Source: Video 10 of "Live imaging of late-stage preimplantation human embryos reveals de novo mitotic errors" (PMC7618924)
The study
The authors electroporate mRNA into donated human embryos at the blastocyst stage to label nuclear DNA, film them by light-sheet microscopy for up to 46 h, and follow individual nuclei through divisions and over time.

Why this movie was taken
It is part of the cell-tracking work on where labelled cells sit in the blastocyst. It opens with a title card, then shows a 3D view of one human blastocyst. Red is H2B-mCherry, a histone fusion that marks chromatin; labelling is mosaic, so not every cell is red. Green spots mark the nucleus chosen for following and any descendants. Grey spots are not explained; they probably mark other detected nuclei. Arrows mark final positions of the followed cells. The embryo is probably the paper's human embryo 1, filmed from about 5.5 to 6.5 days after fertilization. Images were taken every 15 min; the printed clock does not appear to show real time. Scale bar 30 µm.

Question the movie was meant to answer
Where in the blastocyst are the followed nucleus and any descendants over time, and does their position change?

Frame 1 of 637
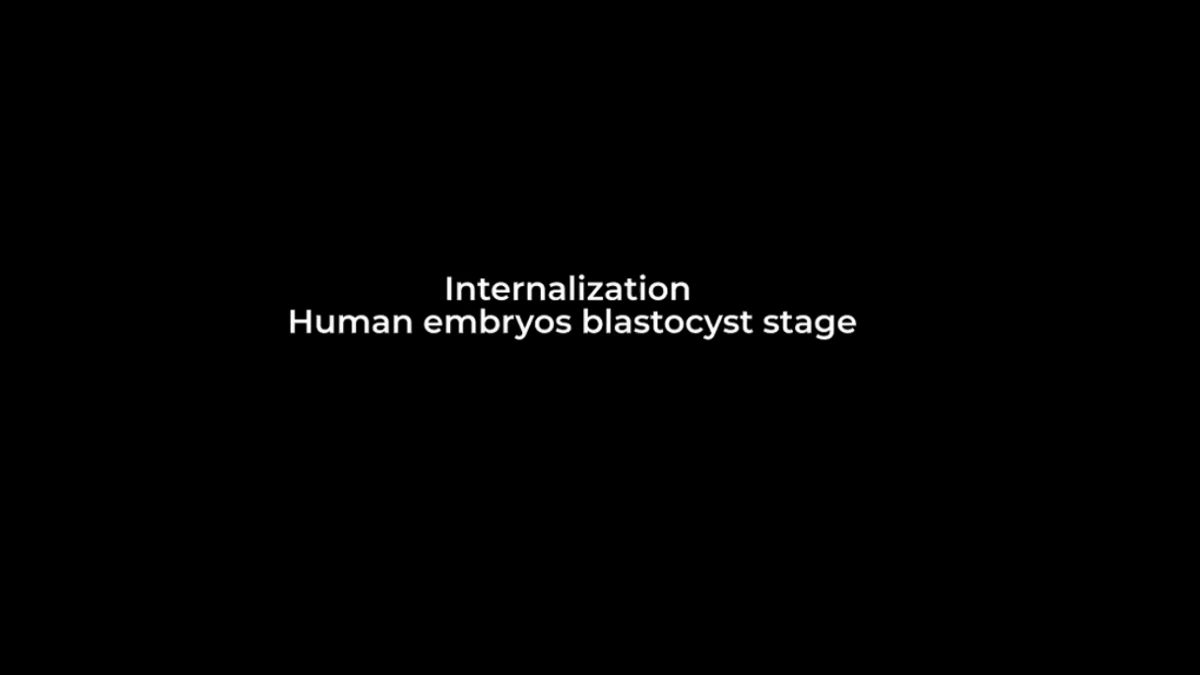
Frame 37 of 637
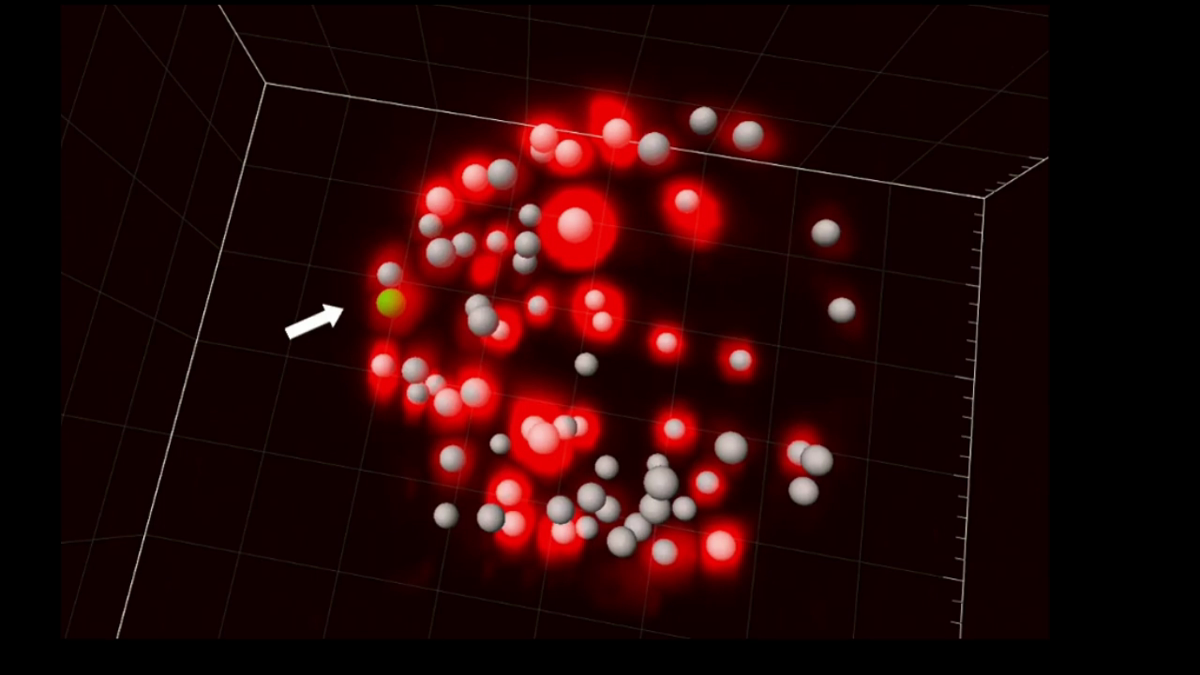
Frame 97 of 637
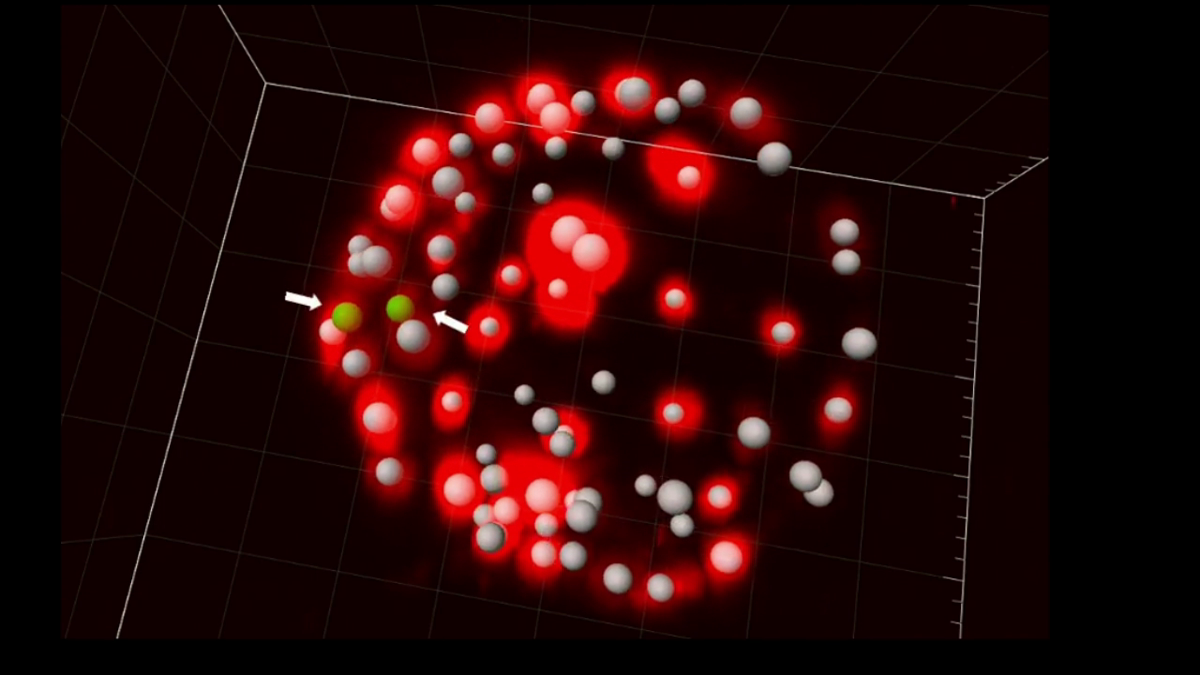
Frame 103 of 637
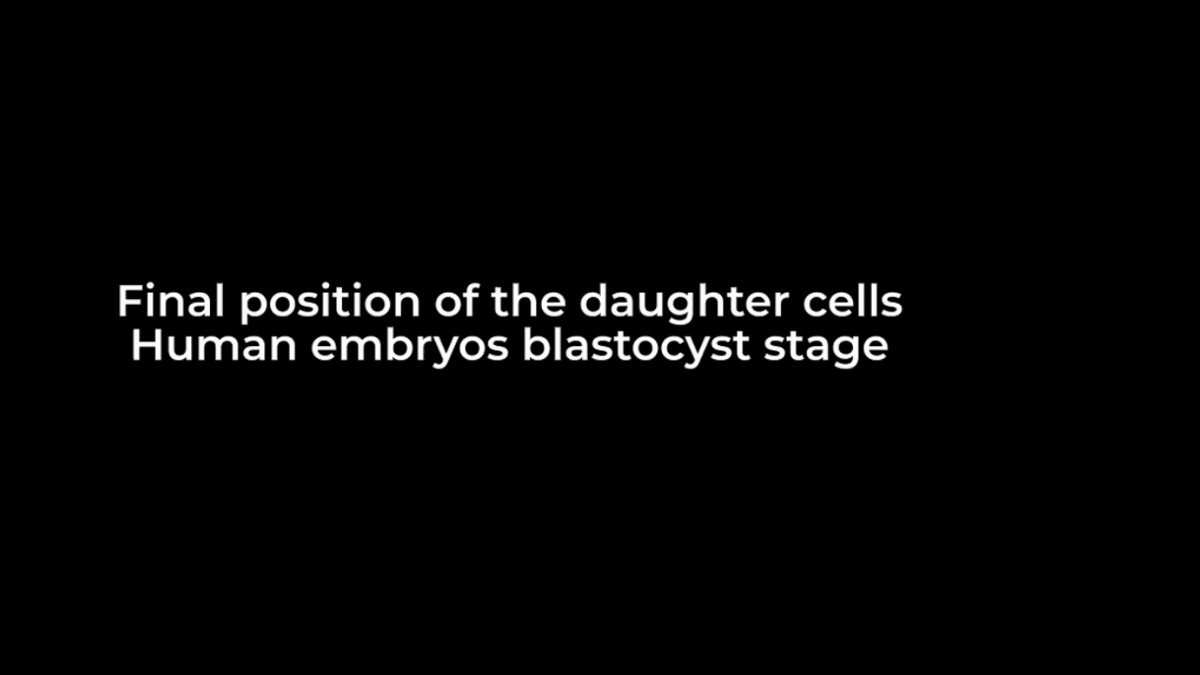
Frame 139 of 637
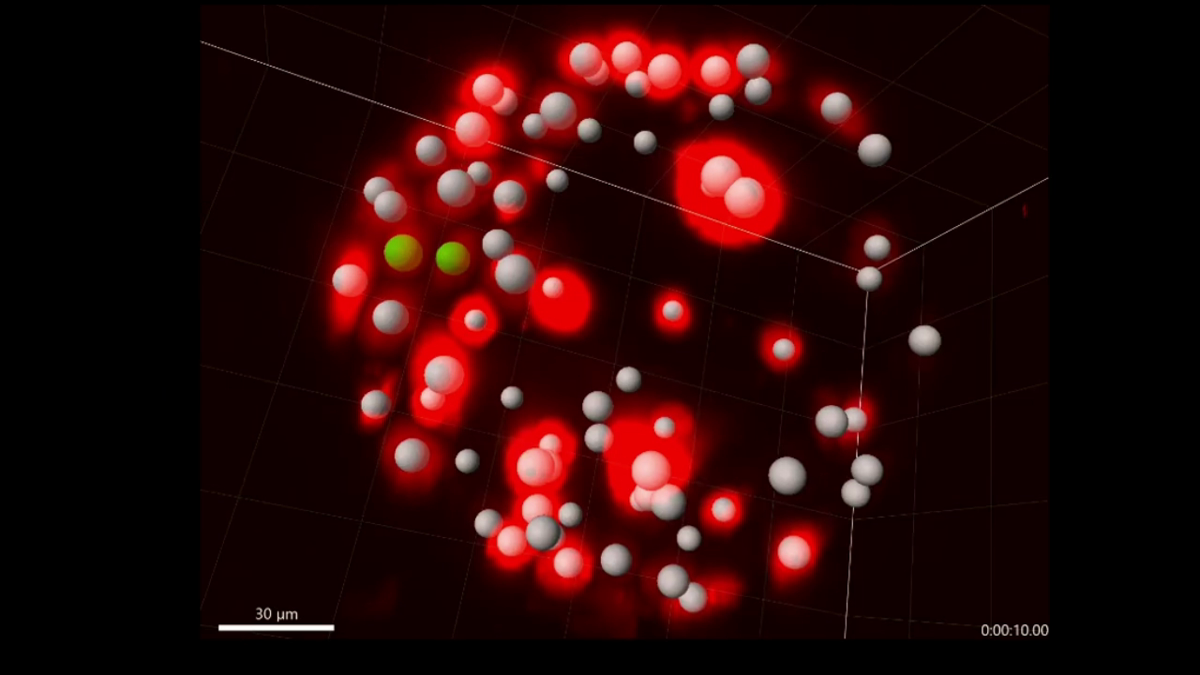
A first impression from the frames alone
Surface-first, then inward: one daughter leaves the rim after birth, not by a radial division. Seen: the followed nucleus brightens at the rim (frame 55). Two daughters then lie along the surface for two time points, and one is about 14 µm further in by frame 73 and stays there. The turning views put her about 14 µm beneath the surface nuclei, with her sister in that layer. Established: in mouse, cells internalize mainly earlier, by oriented division or apical constriction. Inference: a daughter was born in the wall of an expanded human blastocyst and then lost her place there within about one imaging interval. Force, polarity and fate are not shown.

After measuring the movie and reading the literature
Surface-born cell slips inside human blastocyst
In one human blastocyst a surface cell divided, both daughters sat at the surface for about half an hour, and one then moved inside within about 15 minutes; the authors report this single event and draw its timing in their own lineage tree.

The question was whether one daughter of a surface cell in a human blastocyst was born at the surface and only later went inside. In the one case on offer (1 event, 1 of 3 embryos) the evidence says yes, and so do the authors.

What could not be tested comes first. Raw 3D data were not available, so depth below a fitted surface and identity across the inward step were not checked directly. No membrane, polarity, force or fate marker was imaged in this embryo.

In the main movie two daughters lie along the rim at frames 61 and 67. At frame 73 one has stepped about 46 px inward, roughly 12 µm; her sister stays. Video 7 shows the same embryo along another axis. There both daughters lie 6-9 px inside the silhouette for two time points, which bounds true depth from above if the embryo is roughly convex. The mover then goes from 7.5 to 23.1 px in one interval, a step of about 17 px against a median of 2.4 px, while the sister stays at the edge; this argues against drift or collapse. The division axis is about 79° from radial in projection, so a radial division is unlikely. Raw images agree: two compact daughters at the edge, a stretched nucleus, then an empty edge.

Three results weaken this. An automatic scan found 15 other projected inward jumps over 8 px in three embryos, unchecked, some larger, so jump size alone proves little. The mover's label is partly covered at the key frames. And a grey spot near the later position disappears as the green one arrives. A label swap therefore stays at about 10%; the raw edge, steady count and hand-curated tracks argue against it.

The reader's 14 µm needs correcting: it is sister separation in an oblique view, and reaches 18-20 µm in profile. Neither is a surface depth.

The source paper reports the event in words. Its Video 7 tree keeps the daughter's line blue, trophectoderm, for about two time points before it turns red, inner cell, and Video 11 is titled for the transient outer daughter. Order and delay are therefore already published. Figure 5 and Extended Data Fig. 8 could not be displayed. The trees for two other embryos have no inner-cell branch. Repositioning after division is also known in TEAD4-depleted mouse blastocysts.

What is left is a projected division angle and one stretched nucleus in one cell; mechanism and lineage stay open. This is a correct reading of a finding the paper already makes.

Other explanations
1. Label swap at the inward step, about 10%. For: a small grey spot at about (441,279) at frame 67 is nearer the later green position and absent at frame 73 (by eye); projected jumps of this size occur in other labels. Against: in Video 7 the rim nucleus vanishes from the raw edge as the inner label appears, and the stretched shape at frame 751 bridges the two places; the plotted count stays at 62 across the step, with no death marked there; tracks were curated. Not excluded without 3D data.
2. Radial division with one daughter inside from the start, about 4%. Against: both daughters are within 6-9 px of the silhouette for two time points and the axis is about 79° from radial in projection.
3. Whole-embryo shift or collapse, about 1%. Against: the sister did not follow; median step 2.4 px.
4. Same movement, different meaning: the mother was an inner-type cell briefly at the surface, or the mover joined an inner layer of polar trophectoderm. No marker in this embryo; cannot tell.

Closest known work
Nearest is the source paper, PMC7618924 (passages read): same cell, event, order and timing. Left over, in the passages read: step size, this cell's division angle and its stretched nucleus.

PMC13641924 (opened, passages read): mouse early blastocysts in light-sheet; TEAD4-knockdown outer cells internalize by asymmetric division, apical constriction, abscission, or repositioning after division. Same kind of event; differs in species, perturbation, and in having membrane data.

PMC10233721 (opened, passages read): human blastocyst lineage order; not tracking, no internalization in those passages.

PMC10226985 (not opened; abstract opening only): contractility and internalization in mouse and human embryos.

Refs 59 and 60 are cited by the paper as consistent. A report I recall, 'Human trophectoderm becomes multi-layered by internalization at the polar region', was not found in searches; a lead only.

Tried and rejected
Matching Video 11 to Video 7 by silhouette correlation failed (all ≤0.12); time points were aligned by event order. Video 7's scale bar was not measured (my threshold found the panel edge), so depths there are in pixels. The automatic search for inward moves did not single out this event: it gave 16 hits above 8 px over three embryos, 15 unchecked, 8 of them in embryos with no labelled inner cell; not used as evidence for or of rarity. Mover centroids after Video 7 frame 831 were dropped because hull depth then rises to 31-42 px, probably by occlusion (not verified).

